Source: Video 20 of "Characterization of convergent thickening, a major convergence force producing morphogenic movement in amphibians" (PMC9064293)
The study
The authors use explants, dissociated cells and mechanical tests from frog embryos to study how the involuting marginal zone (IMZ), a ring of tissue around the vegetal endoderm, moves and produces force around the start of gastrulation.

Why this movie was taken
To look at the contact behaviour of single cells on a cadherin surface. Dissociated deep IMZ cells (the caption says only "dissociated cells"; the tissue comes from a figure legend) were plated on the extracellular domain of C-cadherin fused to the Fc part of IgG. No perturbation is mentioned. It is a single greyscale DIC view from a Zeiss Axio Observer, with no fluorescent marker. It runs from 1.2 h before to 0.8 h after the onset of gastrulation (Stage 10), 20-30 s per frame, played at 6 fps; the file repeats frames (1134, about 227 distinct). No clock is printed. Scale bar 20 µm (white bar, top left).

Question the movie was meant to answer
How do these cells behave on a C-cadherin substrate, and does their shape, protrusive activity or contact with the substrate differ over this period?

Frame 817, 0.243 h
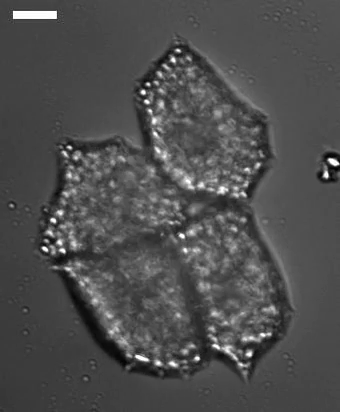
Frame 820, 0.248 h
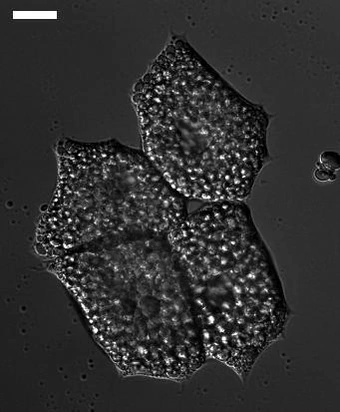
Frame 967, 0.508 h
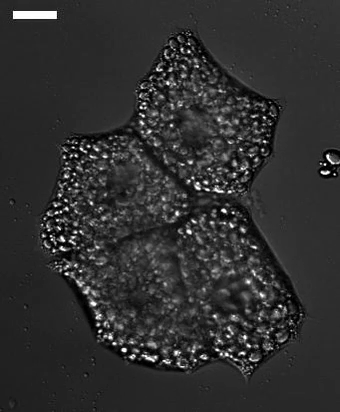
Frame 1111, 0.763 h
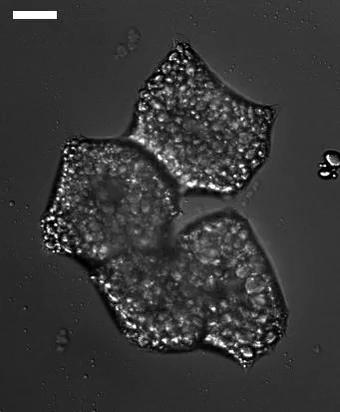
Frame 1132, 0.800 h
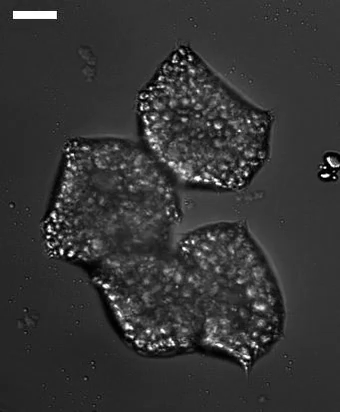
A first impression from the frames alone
One sister boundary disappears while another in the same frames stays distinct. Seen: a platelet-poor dark band, several micrometres wide, separates these sisters through about 0.34 h. From about 0.40 h it is largely lost over much of its length, although the edges and the contact between the other two daughters remain distinct, notably at 0.570 h. It partly returns at 0.628 h when the smooth cell contracts. By 0.742-0.800 h yolk texture again runs almost continuously between the two cells, with only an outer notch. Global defocus therefore does not explain it easily. Inference: the likeliest cause is that the contact tilts and one cell slides under or over the other; tighter apposition, a retained cytoplasmic bridge or late regression of cytokinesis are less likely alternatives. The partial return of the boundary argues against early complete fusion but does not settle the final state.

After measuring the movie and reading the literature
Cell boundary blurs as focus and contact change
In one film the dark line between two touching sister frog cells fades, returns when one cell contracts and fades again; the first fading depends on focal plane and is partly shared by a non-sister contact, so a sloping or tightened contact is likelier than fusion, but the last fading could not be tested.

What cannot be tested comes first. Only a z-stack, membrane label or dye could settle whether these two cells stay separate at the end, and the film has none. It is one movie and one sister pair.

Two sister cells, born when the lower founder cleaves about 0.65 h before gastrulation, lie side by side on a cadherin surface with a dark, yolk-free cleft between them. The first reader saw this cleft fade late in the film while that of the upper pair stayed clear. That contrast is real: counting sampled frames clearly above in-cell texture, the lower contact falls from 14 of 15 to 1 of 5, recovers in 4 of 5 as the smooth cell contracts, then ends at 0 of 7, while the upper contact is clear in 31 of 32. The onset was dated too early: at 0.40 h the contact still scores 0.58, and the loss comes at about 0.51 h.

The first fading depends on focal plane. The microscope was refocused between frames 985 and 991. A line along the inner part of the contact exceeds all null paths in 6 of 6 frames before that step and 0 of 5 after it, although the average over the full contact did not change. The founder pair's boundary also fades to in-cell level early in the film and is clear after another refocus. The smooth cell's non-sister contact weakens and recovers as well, but only partly: it stays above texture in 3 of 5 and then 4 of 7 frames. So the effect is not confined to sisters, yet the final loss is strongest between them.

The best account is a closing cleft whose wall becomes sloped or overlapped, so transmitted light no longer shows it edge-on. Fading, recovery and one focus dependence are seen; tilt and its cause are inferred. Uniform defocus fails because the upper contact stays sharp. Fusion, furrow regression or a bridge is unlikely, chiefly because the boundary returned and an outer notch persists, but the last frames do not exclude it. Motion does not help: shear across the contact exceeds that inside both cells in only 6 of 11 final intervals, and platelet tracking was too poor.

The paper already describes contractions and detachment at divisions followed by re-spreading; its one figure for this experiment plots spreading rate, and the only supplement is a reporting form. Whether the late contraction belongs to a division is not shown here. The other movies opened cannot test the point. This is mainly an imaging caution.

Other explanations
1. Uniform defocus alone, about 5%. For: refocus steps and drift. Against: UL|UR above null in 31 of 32 sampled frames from 821 on.
2. Tighter vertical apposition without tilt, about 9% as sole cause. For: cleft weakens gradually at 821-951. Against: inner line disappears across a refocus.
3. Retained or reopened cytoplasmic bridge, about 4%. For: texture is continuous at the end. No positive sign; not excluded by DIC.
4. Late furrow regression or fusion, about 4%. For: LL|LR above null in 0 of 7 final frames while UL|LL is in 4 of 7, and no wall can be traced. Against: boundary returned fully at 1031; an outer notch persists. The motion test does not help: with equal spacing, shear across the line at 1075-1131 is 1.89 px against 1.13 (LL) and 1.70 (LR), exceeding both in only 6 of 11 intervals.

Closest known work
Nearest: PMC9064293 (source, relevant passages read): same movie; contraction, detachment and re-spreading at divisions. What is left over is only that a boundary's visibility fades, which is mainly an imaging matter.
PMC10861091 (passages read): EM of Xenopus chordamesoderm contacts; variable widths and gaps, with section tilt distorting apparent width. Differs: fixed tissue.
PMC7567069 (passages read): single Xenopus mesendoderm cells colliding, Cadherin3-dependent contact inhibition; differs: migration direction, no boundary visibility.
PMC8553573 and PMC3102083 (abstract openings only, not opened): mesoderm cells migrating over each other; intercellular bridges in zebrafish gastrulae.
No report of fusion of Xenopus gastrula sisters was found in a limited search.

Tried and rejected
Shear across the contact first seemed to favour two bodies; with an equal-spacing control it is inconclusive (6 of 11 final intervals; also only 6 of 16 and 8 of 13 when the cells were visibly separate) and is withdrawn. Platelet matching for crossing was too poor inside LL to show or exclude crossing. Full co-fading of both LL contacts was narrowed to partial. Videos 18 and 19 are unsuitable controls.

